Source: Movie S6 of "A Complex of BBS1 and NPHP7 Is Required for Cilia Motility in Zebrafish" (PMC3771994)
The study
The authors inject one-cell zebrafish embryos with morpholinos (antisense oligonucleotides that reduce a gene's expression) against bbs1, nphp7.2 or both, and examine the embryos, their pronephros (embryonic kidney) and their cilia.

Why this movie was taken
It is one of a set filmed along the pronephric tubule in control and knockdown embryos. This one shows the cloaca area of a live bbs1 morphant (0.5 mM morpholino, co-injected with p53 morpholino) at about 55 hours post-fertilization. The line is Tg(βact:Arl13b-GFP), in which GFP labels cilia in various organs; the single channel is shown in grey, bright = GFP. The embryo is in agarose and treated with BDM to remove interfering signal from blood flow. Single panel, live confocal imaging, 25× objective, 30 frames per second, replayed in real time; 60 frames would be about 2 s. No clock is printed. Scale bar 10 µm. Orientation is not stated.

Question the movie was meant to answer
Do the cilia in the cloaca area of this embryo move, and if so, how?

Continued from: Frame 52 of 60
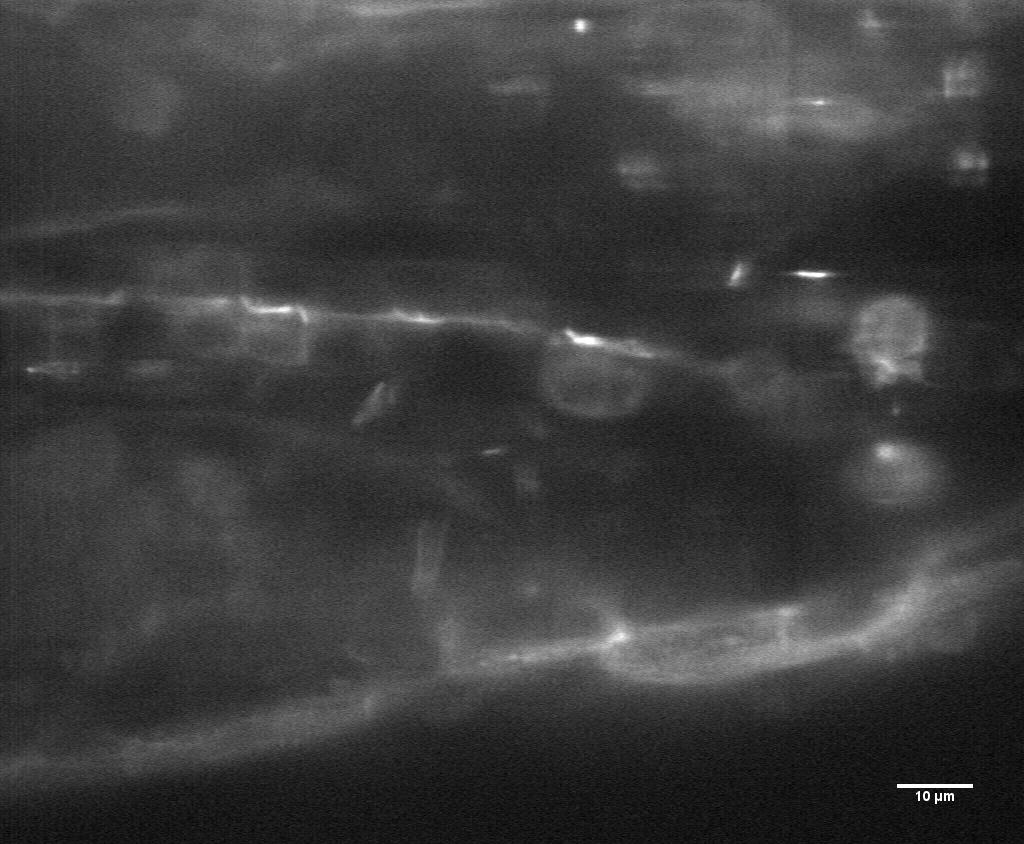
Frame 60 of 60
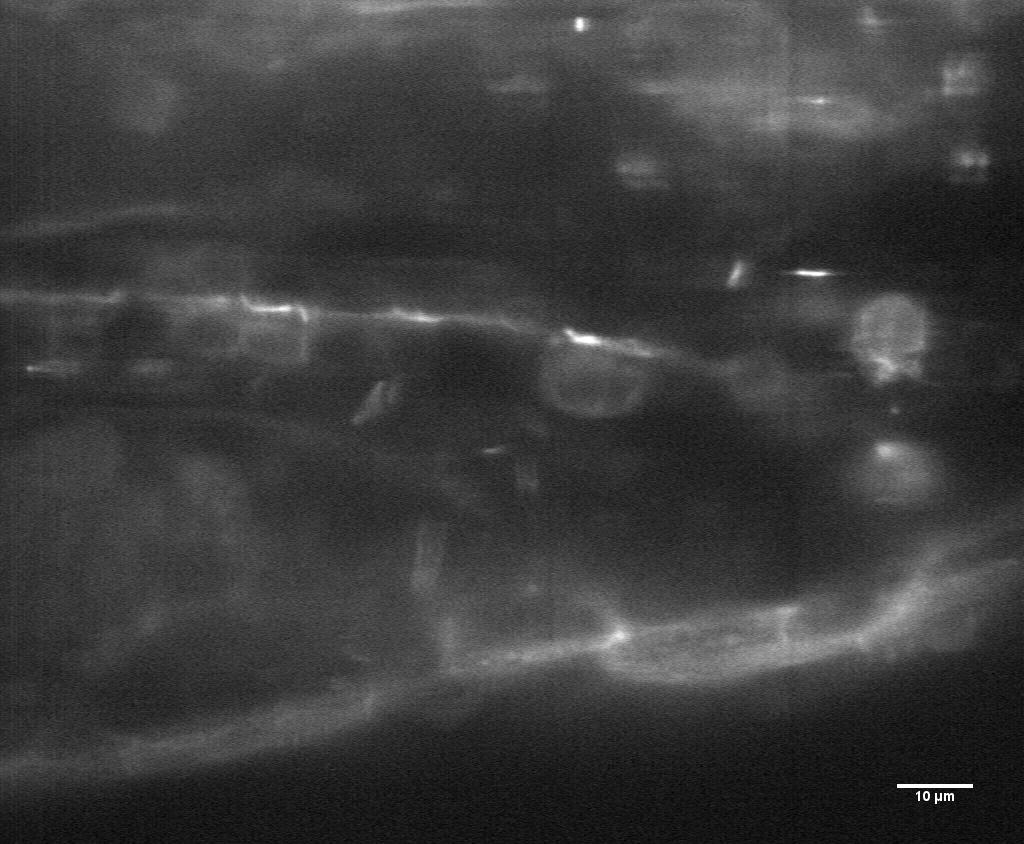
The cilia on the presumed duct surface show no beating through the end of the recording, about 2 s in all. The kinked cilium above the boxy cells and the tapered one against the rounded cell keep their bends, and the strands at the base of the round cell near the body edge's upturn hold their shape. What motion there is belongs to the tissue, which relaxes from its fifth surge. The surges have recurred at 2.6 Hz, about 157 per minute, carrying cilia and cells together by less than 0.2 µm along the duct.

The fainter rod below the boxy cells keeps its ends and stripes. The short, sharp rod between duct and body edge has faded further from one end, to about 2.2 µm, still without any oscillation of its own.

The movie's answer is that the clearly resolved cilia are present but still, moved only passively, and so probably add no active drive to fluid near the cloaca. Beating cilia in the cloaca area of the study's control embryos make a motility defect the likely reading, although one embryo cannot prove that Bbs1 reduction caused it.

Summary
In zebrafish pronephros generally, beating cilia help drive fluid down the duct toward the cloaca. In this bbs1 morphant, Arl13b-GFP marks cilia about 5 to 12 µm long, the brightest along a thin line that is probably the duct's lumen-facing surface. These bright cilia made no stroke of their own over about 2 s. The kinked cilium above the boxy cells and the tapered one against the rounded cell kept their bends from frame 1 to the end (frame 60). Their only motion was passive: the tissue surged toward the body edge five times, at 2.6 Hz (about 157 per minute), carrying cilia and cells together by less than 0.2 µm. The rate fits a weak heartbeat that BDM did not abolish, since zebrafish hearts beat at about 137 per minute at 48 hours and 171 at 72 hours [PMC13262856]; vibration of the mount is not excluded. The fainter striped rods kept their stripes. Cilia were therefore assembled and held the reporter but showed no motor activity. The fault probably lies in their axonemes, dynein motors or regulation, and they probably add no active drive to fluid here. Flow itself was not visible.

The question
The cilia do not visibly beat; they only ride with the pulsing tissue. Relative to the cells beneath, the bright cilia stayed in place to within about 0.02 µm, and neither they nor the fainter rods showed a repeated stroke. In control embryos of the same study, cilia in the cloaca area changed shape from frame to frame, as they did in an embryo given a lower bbs1 morpholino dose (0.2 mM). So beating is detectable at this frame rate, and cilia in this region are normally motile. Only a beat locked very near 30 Hz, or below optical resolution, could escape. A Bbs1-dependent, dose-related loss of motility is the likely reading, but it rests on single embryos and on the assumption that all received the same BDM treatment.

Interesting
1. The tissue pulse grows with distance from the body edge, from less than 0.1 µm at the skin to about 0.3 µm on the far side of the duct, so the embryo deforms or tilts rather than the whole image shaking. The same 2.6 Hz pulse appears in the study's other movie of a 0.5 mM bbs1 morphant that was examined (the middle tubule), but not in the two controls or the lower-dose morphant. I am sure of the pulse, moderately confident that it is cardiac, and unsure why it differs; recording the heart alongside would test this. If it is cardiac, BDM was acting incompletely here, which makes drug-stopped cilia a weaker explanation.

2. The three brightest cilia, or cilia groups, on the duct line sit roughly 20 µm apart, wider than the roughly 8 µm boxy cells. Probably only some cells bear strongly labelled cilia, or several cilia overlap. In other work, tufts of many cilia occur in the distal duct but not in the cloaca itself [PMC1781496], so whether these are tufts depends on how close they are to the opening. Basal-body and cell-border labels in controls and morphants would test this.

3. The bright cilia lie along the duct, which is the normal orientation for pronephric cilia [PMC1781496], so posture alone is not a defect. The short, sharp rod between duct and body edge faded from one end, from about 3.4 to 2.2 µm over the movie, with its other end fixed. It is probably tilting out of focus; confidence is moderate, and a fast focal stack would show it.

